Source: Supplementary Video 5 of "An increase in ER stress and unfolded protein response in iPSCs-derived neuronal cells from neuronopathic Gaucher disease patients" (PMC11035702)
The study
The authors turn human induced pluripotent stem cells (iPSCs) from a healthy volunteer (control) and two type-3 Gaucher disease patients (GD3-1, GD3-2; homozygous GBA1 L444P) into neuronal cultures, which contain neuron-like and glial cells, and compare their calcium handling, stress markers and survival.

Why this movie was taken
It appears to be one of the recordings of the response to 10 mM caffeine, a ryanodine receptor agonist used to test calcium release from the endoplasmic reticulum (ER). Some cultures were first treated for 30 min with 40 µM cyclopiazonic acid (CPA) to deplete ER calcium. The caption does not say which cell line is shown or whether CPA was used. Live cells are loaded with the calcium dye Fluo-8 (shown in grey, brighter when calcium rises). Single panel, confocal microscope; recordings were made at 2 frames per second. The time of caffeine addition and the scale are not given.

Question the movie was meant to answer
Does intracellular calcium change during the recording, in which cells, and when?

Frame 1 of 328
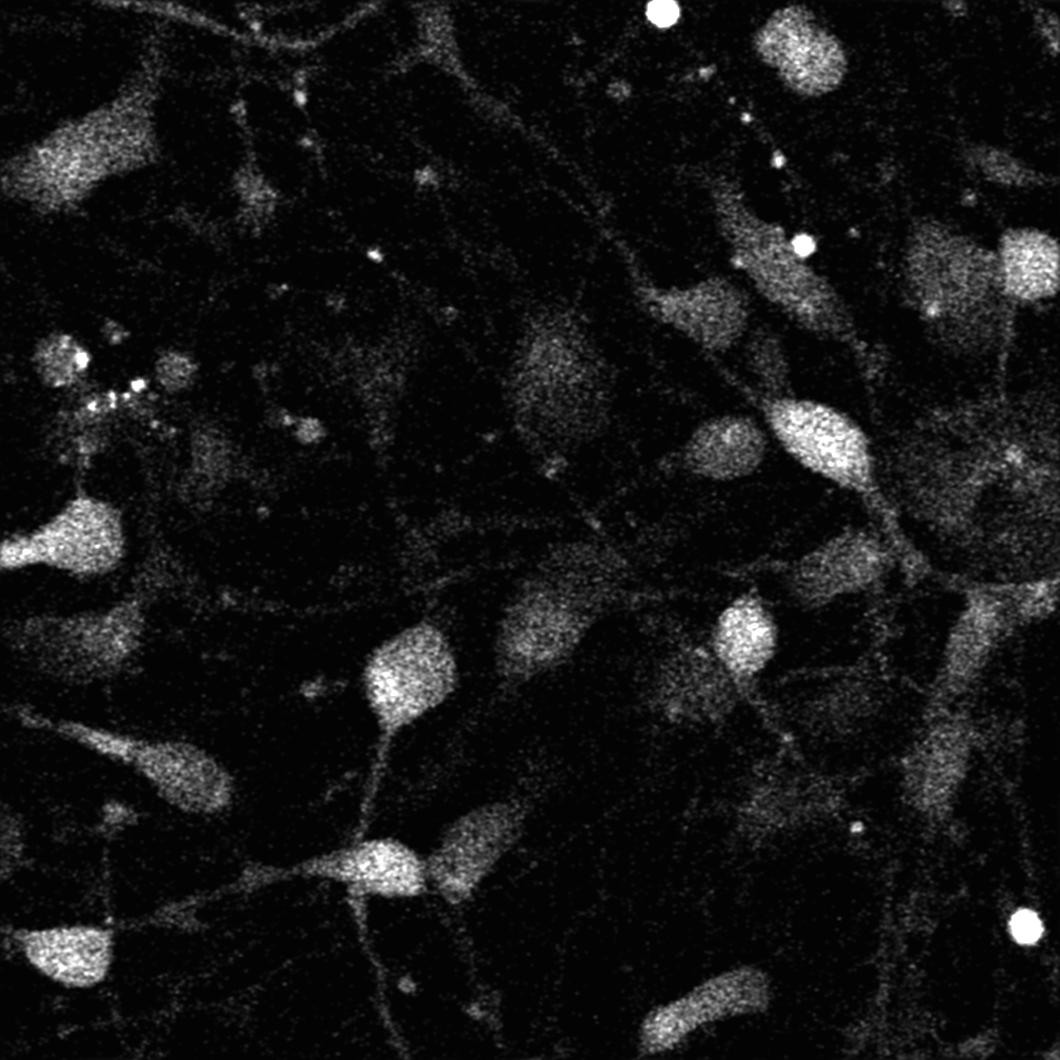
This is a mixed human iPSC-derived culture. The cells with compact round or spindle-shaped bodies and one or two thin processes look neuron-like, while the broad, faint, flatter cells among and beneath them are probably glia, though no marker confirms either identity. Cells like these normally hold cytosolic calcium near 100 nM: SERCA pumps load calcium into the ER, plasma-membrane pumps and exchangers expel it, and ryanodine receptors can release the ER store. Caffeine makes those receptors open at resting calcium, so a cell with a filled store and functional receptors should show a cytosolic rise; CPA blocks SERCA and lets the store leak empty, which should blunt it. The GBA1 mutation impairs lysosomal glucocerebrosidase, and in other work a drug-induced neuronal model of Gaucher disease and L444P patient-derived neurons showed exaggerated ryanodine-receptor release (reviewed in PMC4751977).

At this first time point the cells are probably at rest, but one frame cannot establish a baseline. Fluo-8 is fairly even across most somata; the teardrop-shaped neuron-like soma at the lower left has a brighter patch near the base of its lower process, which could be thicker cytoplasm, trapped dye or locally higher calcium. Several neuron-like somata outshine their neighbours; because Fluo-8 is a single-wavelength dye, this may reflect loading, thickness or focus as much as higher calcium. The small, intensely bright spheres and beaded strings are possibly dead-cell remnants and degenerating neurites, so the intact somata are the ones to follow.

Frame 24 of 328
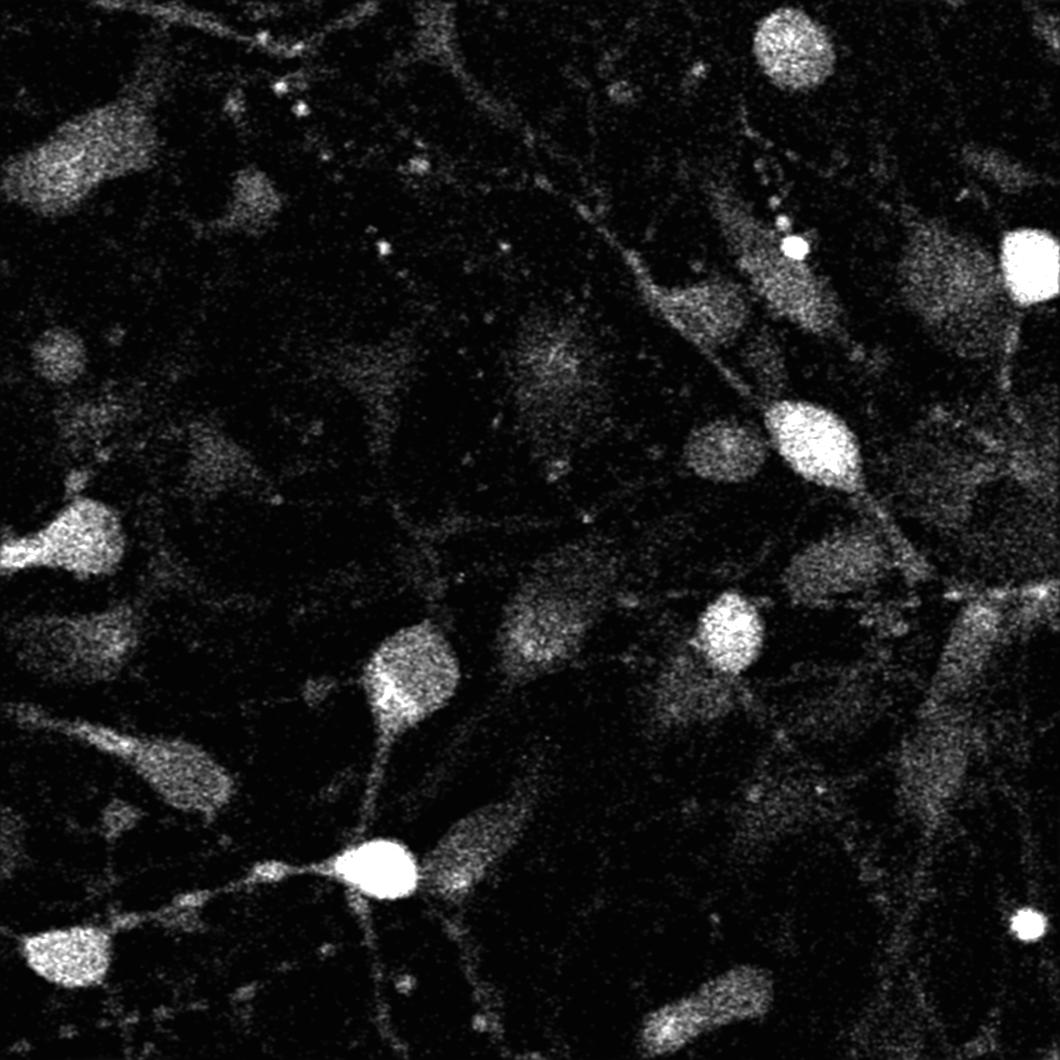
A subset of neuron-like cells is now raising cytosolic calcium, while most of the culture stays near baseline. Fluo-8 held steady for about 8 s, which supports the resting state guessed earlier. Over the next 4 s the spindle-shaped soma at the lower left and the round soma at the right edge climbed to saturation, and the central spindle cell rose modestly. Thin processes brightened too, including the varicose one beside the lower-left soma, so the rise is not confined to cell bodies. The broad, glia-like cells and several neuron-like neighbours barely changed, which argues against a focus shift as the whole explanation.

Loose debris was displaced or swept away as the rise began, suggesting that solution was added, probably caffeine. Ryanodine-receptor release from filled ER would fit, with the uneven response reflecting differing stores or receptors. Flow-evoked or spontaneous firing, with calcium entry through voltage-gated channels, remains possible.

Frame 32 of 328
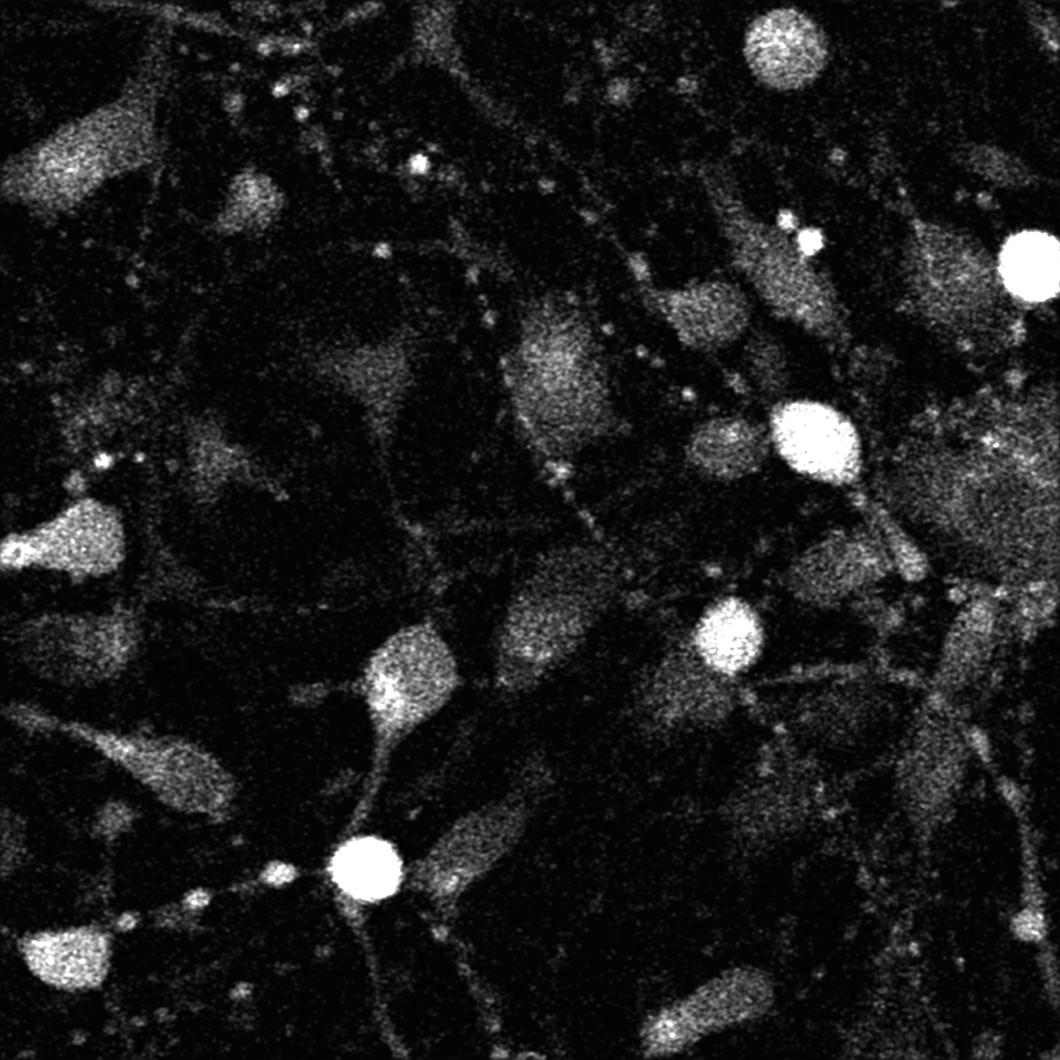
The first responders are changing shape while their calcium stays high, but the shape change is not confined to them. Over 4 s the saturated lower-left soma rounds from a spindle into a near-sphere, and the central spindle cell brightens further and becomes plumper. The lower-left and central cells' processes, and thin neurites across the culture, break up from fairly continuous threads into strings of swollen beads. The oval cell at the top also turns circular although its Fluo-8 has not risen.

The rounding and beading therefore probably follow the added solution, through osmotic or flow stress or a small focus shift, rather than calcium itself. In another recording from this study, thin neurites also bead within about 2.5 s of the debris moving, although few somata there raise calcium. Ryanodine-receptor release may have started the rise in the first responders, but its persistence suggests added calcium entry or slow clearance, although saturation hides any partial decline.

A second, flatter population is starting to respond: the flat oval cell above the centre and the three-armed cell to its left have roughly doubled, and the broad, probably glial cell at the right edge is just brightening. These rises begin about 6 s after the first responders.

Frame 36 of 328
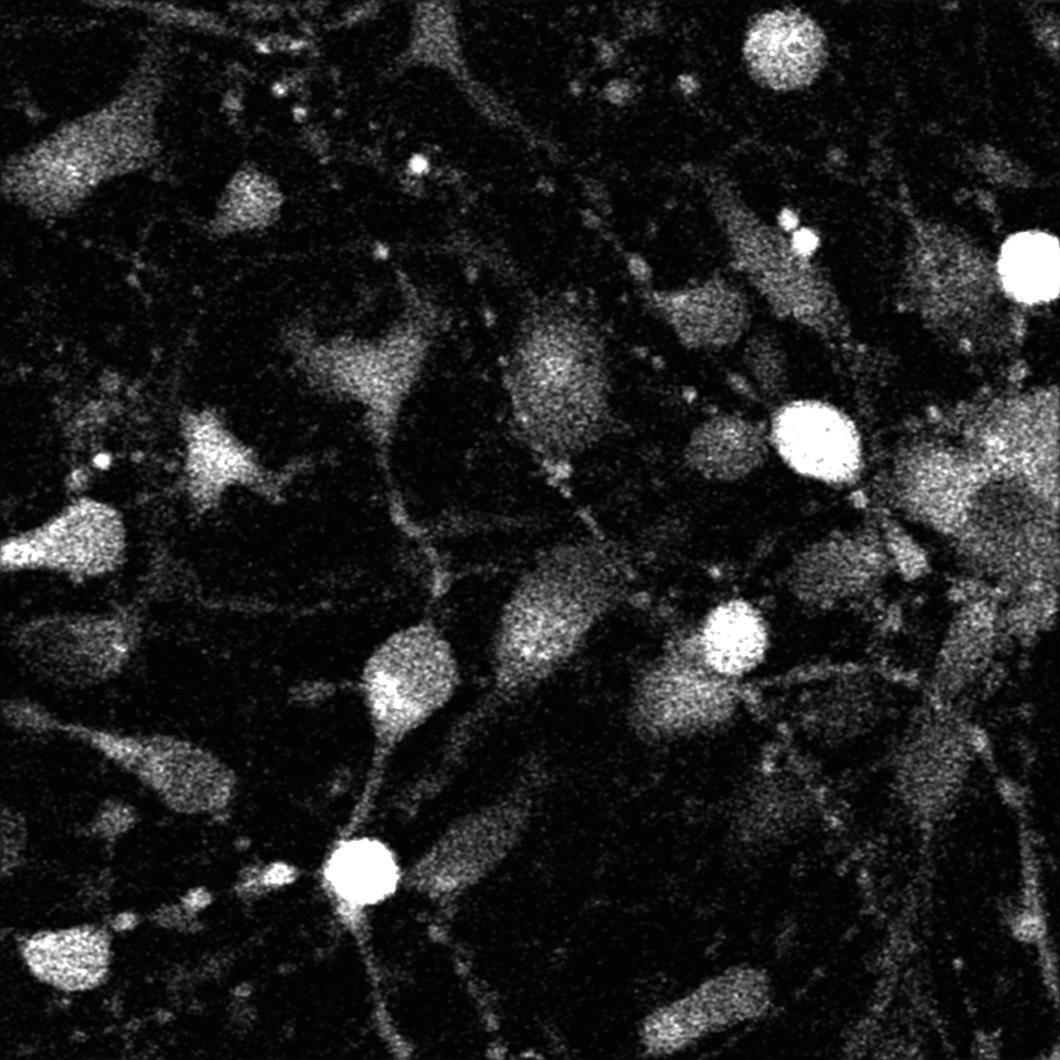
The flatter cells now raise calcium almost together, about 6 to 8 s after the first responders. The dim, three-armed cell left of centre, with its descending process, doubles and levels off, while the small star-shaped cell to its left nearly triples. The flat oval cell above the centre, the one nearer the middle, the flat cell beneath the bright round soma and the broad, probably glial cell at the right edge also climb steeply. All six pass half of their gain within about 2 s of one another, while many neuron-like neighbours hold steady. Focus drift alone cannot explain this, though it may sharpen the processes.

In the broad cell a rounded area stays darker, probably a nucleus or an overlapping cell. It is not a late responder: it brightened about 2 s before the cytoplasm around it and has already stopped, and the cytoplasm has now overtaken it.

These cells are scattered, with no clear front passing between neighbours. Their near-synchrony fits a shared bath stimulus acting on one cell type with similar ryanodine-receptor release thresholds. ATP from stressed cells could also contribute, but 10 mM caffeine, if present, would tend to inhibit IP3 receptors, as known from other cells (PMC5284483). The first responders remain saturated and beaded, with no visible recovery.

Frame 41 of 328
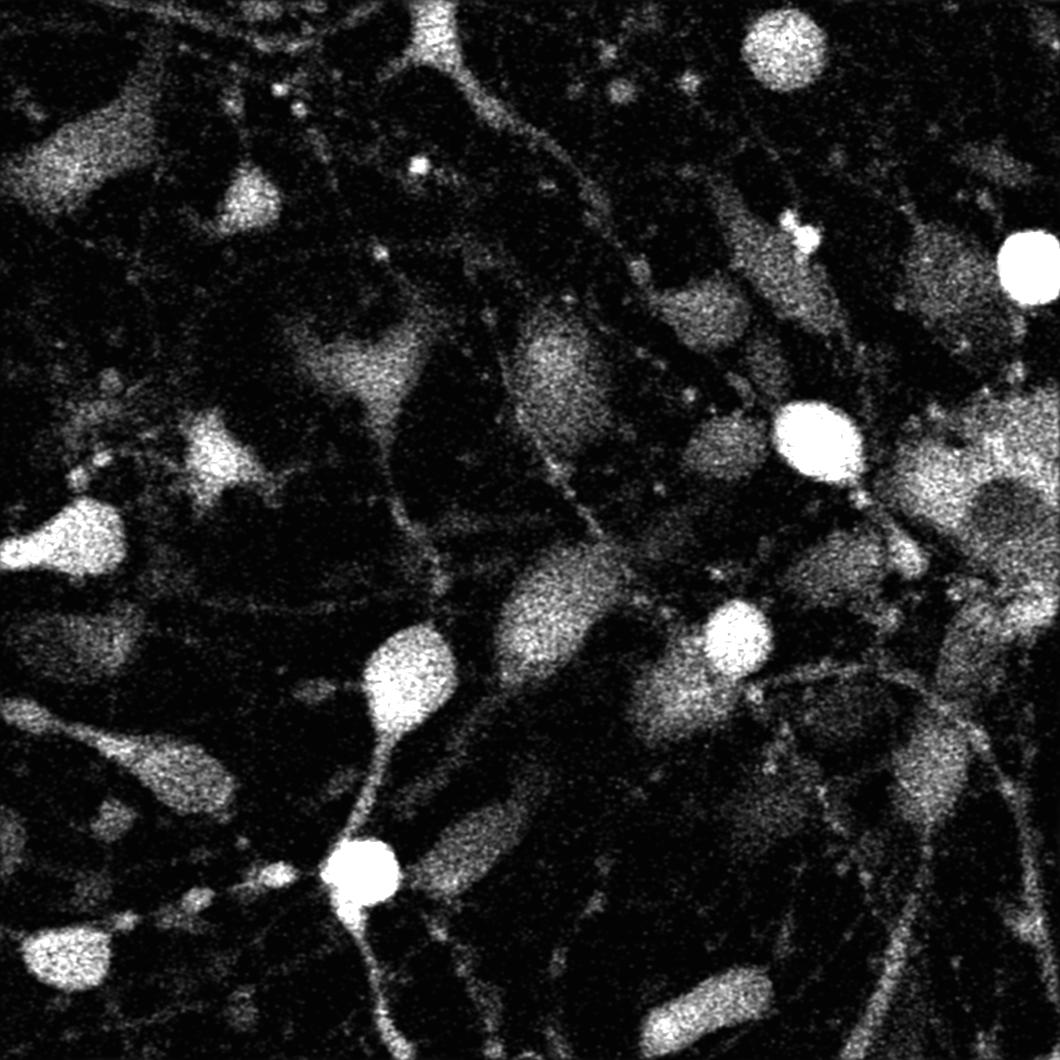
Calcium is still spreading to new cells 2.5 s later, again patchily. The teardrop-shaped neuron-like soma above the saturated lower-left cell brightens steadily. Its signal was strongest near the base of its lower process and now fills the soma, which fits release or entry there followed by diffusion, though the hot spot was already present. That process reaches the saturated cell, so transfer between them is conceivable, but contact alone doesn't show it. The cell at the top edge brightens along with its long process, as does a spindle cell below the broad one. Continued drug arrival or differing release thresholds probably explain this scatter.

In the broad cell, cytoplasm around the dark area brightens, leaving a sharper disc that favours a nucleus over an overlapping cell. The three-armed cell has stopped rising and its process dims slightly. Several lower-right neurites now look continuous, suggesting a focus shift that may exaggerate some gains. The earliest responders remain saturated, without recovery.

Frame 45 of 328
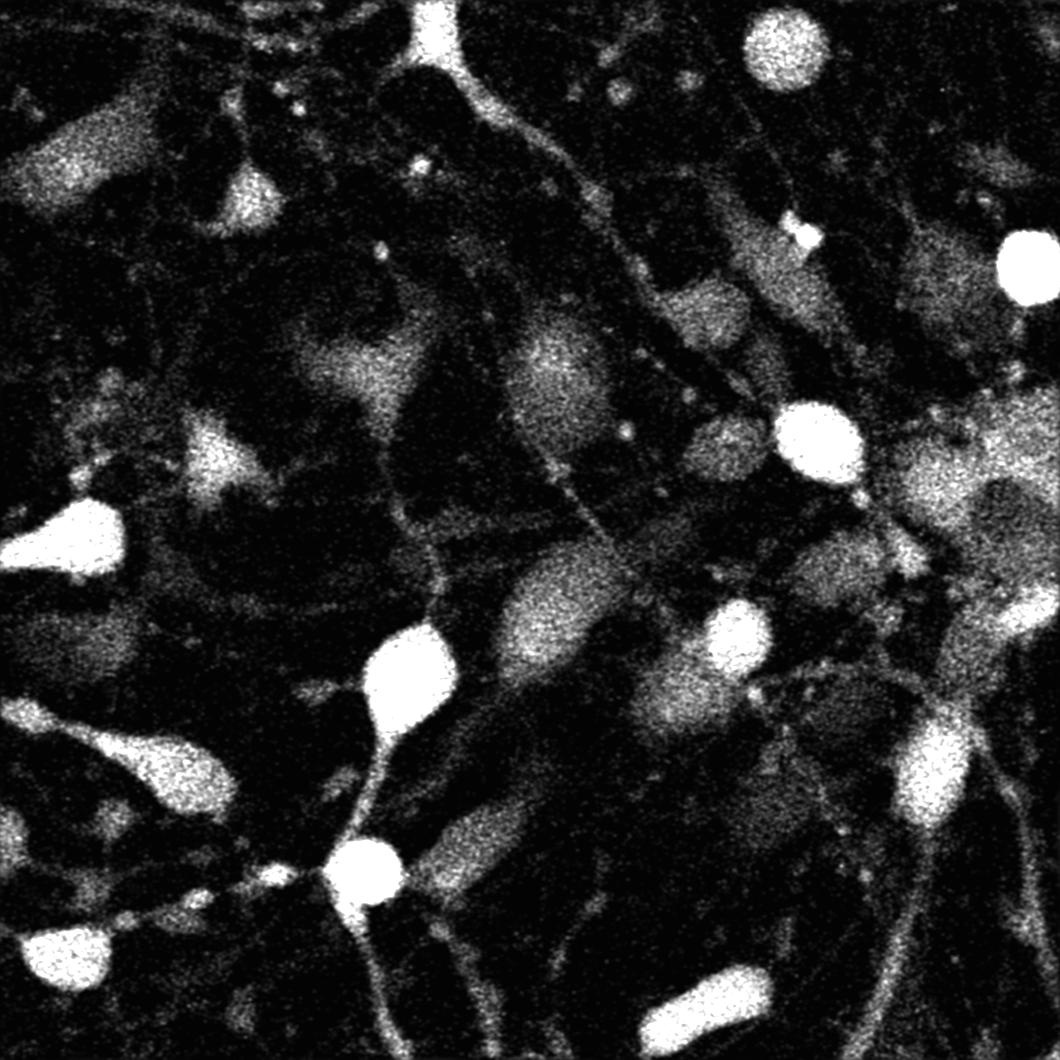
Calcium is now climbing in a wider group of neuron-like cells at once, while the flatter responders level off. The spindle cell below the broad one goes from moderate to nearly saturated in 2 s, in a smooth ramp. Its soma gains far more than its descending process, so the rise is probably generated in the cell body, where ER is plentiful, rather than arriving along that neurite. The club-shaped cell with a thick process running to the left edge doubles over the same 2 s. The teardrop soma, the flask-shaped and dome-shaped cells at the left edge, the rod-shaped cell at the bottom and the top-edge cell also brighten strongly.

These cells are far apart, which favours a shared bath stimulus over transfer between neighbours. Ramps this gradual suit progressive store release or sustained entry better than single action potentials.

The broad, probably glial cell is at its peak and no longer rising, and its darker disc keeps the same contrast, so release or entry there now roughly matches clearance. The oval cells near the centre right stay almost unchanged, and the earliest responders remain saturated.

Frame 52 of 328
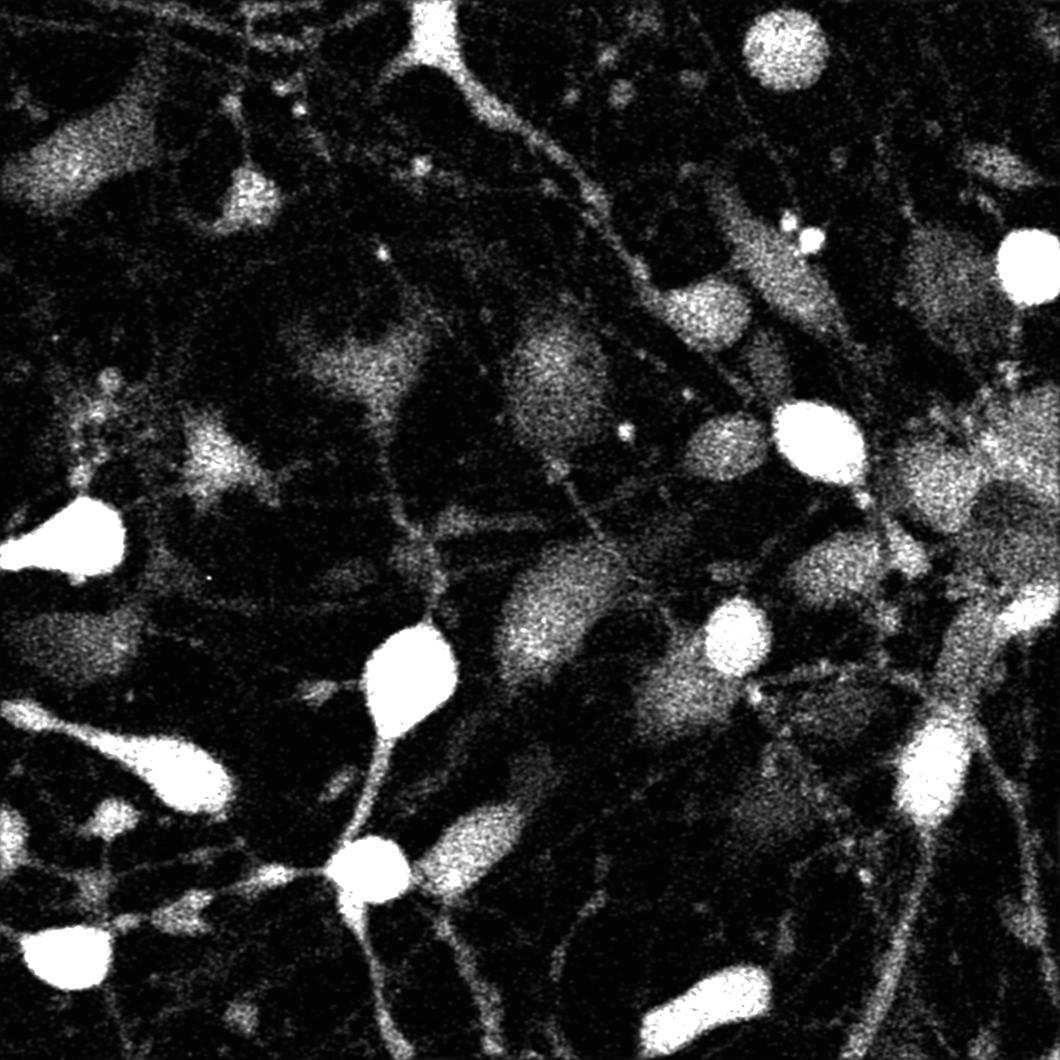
Calcium is still recruiting late responders among the neuron-like cells. The club-shaped cell finishes its climb and saturates within about 1.5 s. Its neck was brighter than its soma at rest too, and the soma has gained proportionally more, so this does not show calcium spreading in from the neck. The dome-shaped cell below it also saturates, while the oval cell touching the first responder brightens more slowly.

The small somata near the centre right, nearly unchanged before, now rise: the round soma beside the top-edge cell's long process by more than half, and the ovals by about a third. They seem to be delayed rather than unresponsive, perhaps because of smaller stores or a higher release threshold, although sharper outlines and newly visible neurites suggest that focus contributes.

The broad, probably glial cell starts to dim, together with its darker disc, which fits calcium clearance there. The other flat cells also slip back a little. The beaded process beside the first responder looks more continuous, so the beading is beginning to reverse while that cell's calcium stays high. The early somata remain saturated, so any decline in them is hidden.

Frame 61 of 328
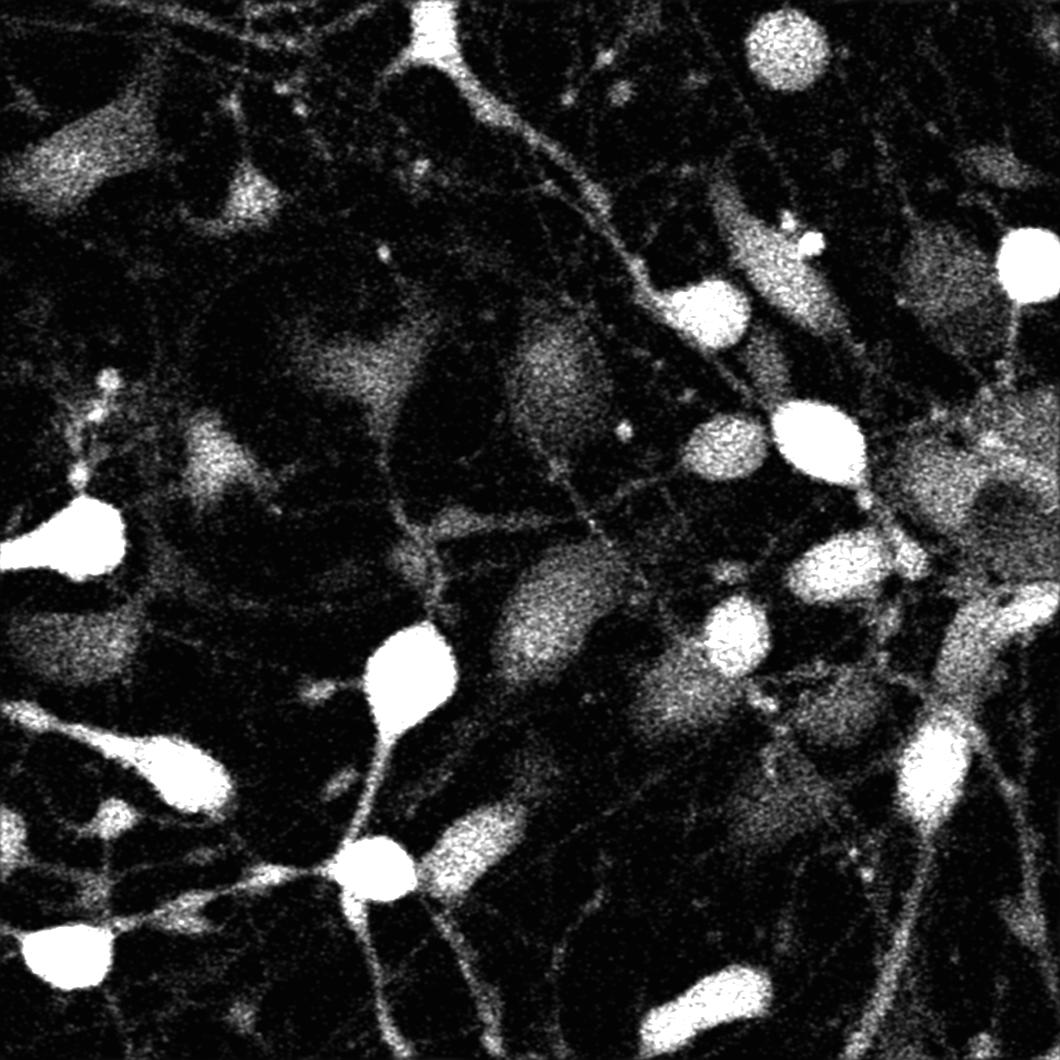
The delayed neuron-like cells near the centre right are now mounting strong calcium rises, and the culture as a whole reaches its peak Fluo-8 signal, about twice the resting level. Over 4.5 s, the oval soma beside the broad, probably glial cell climbs from dim to bright, slowly at first and then faster, and the round soma below the top-edge cell's long process ramps steadily to near saturation. The oval between them gains about 40%, and the upper spindle cell and the curved cell below the broad one climb too. This confirms that these cells were delayed rather than unresponsive. The late acceleration would fit calcium-induced calcium release, in which released calcium helps open further ryanodine receptors, though entry through voltage-gated channels could do the same.

The flatter cells move the other way: the broad, three-armed and star-shaped cells all dim, too differently from their neighbours for focus alone. The club-shaped cell stays saturated and the bottom rod stays near its peak.

The earliest responders stay saturated, but their outlines are recovering: the lower-left soma is oval and tapered again, its process is largely continuous, and the central soma is lengthening. Rounding and beading are thus reversing while calcium is still high.

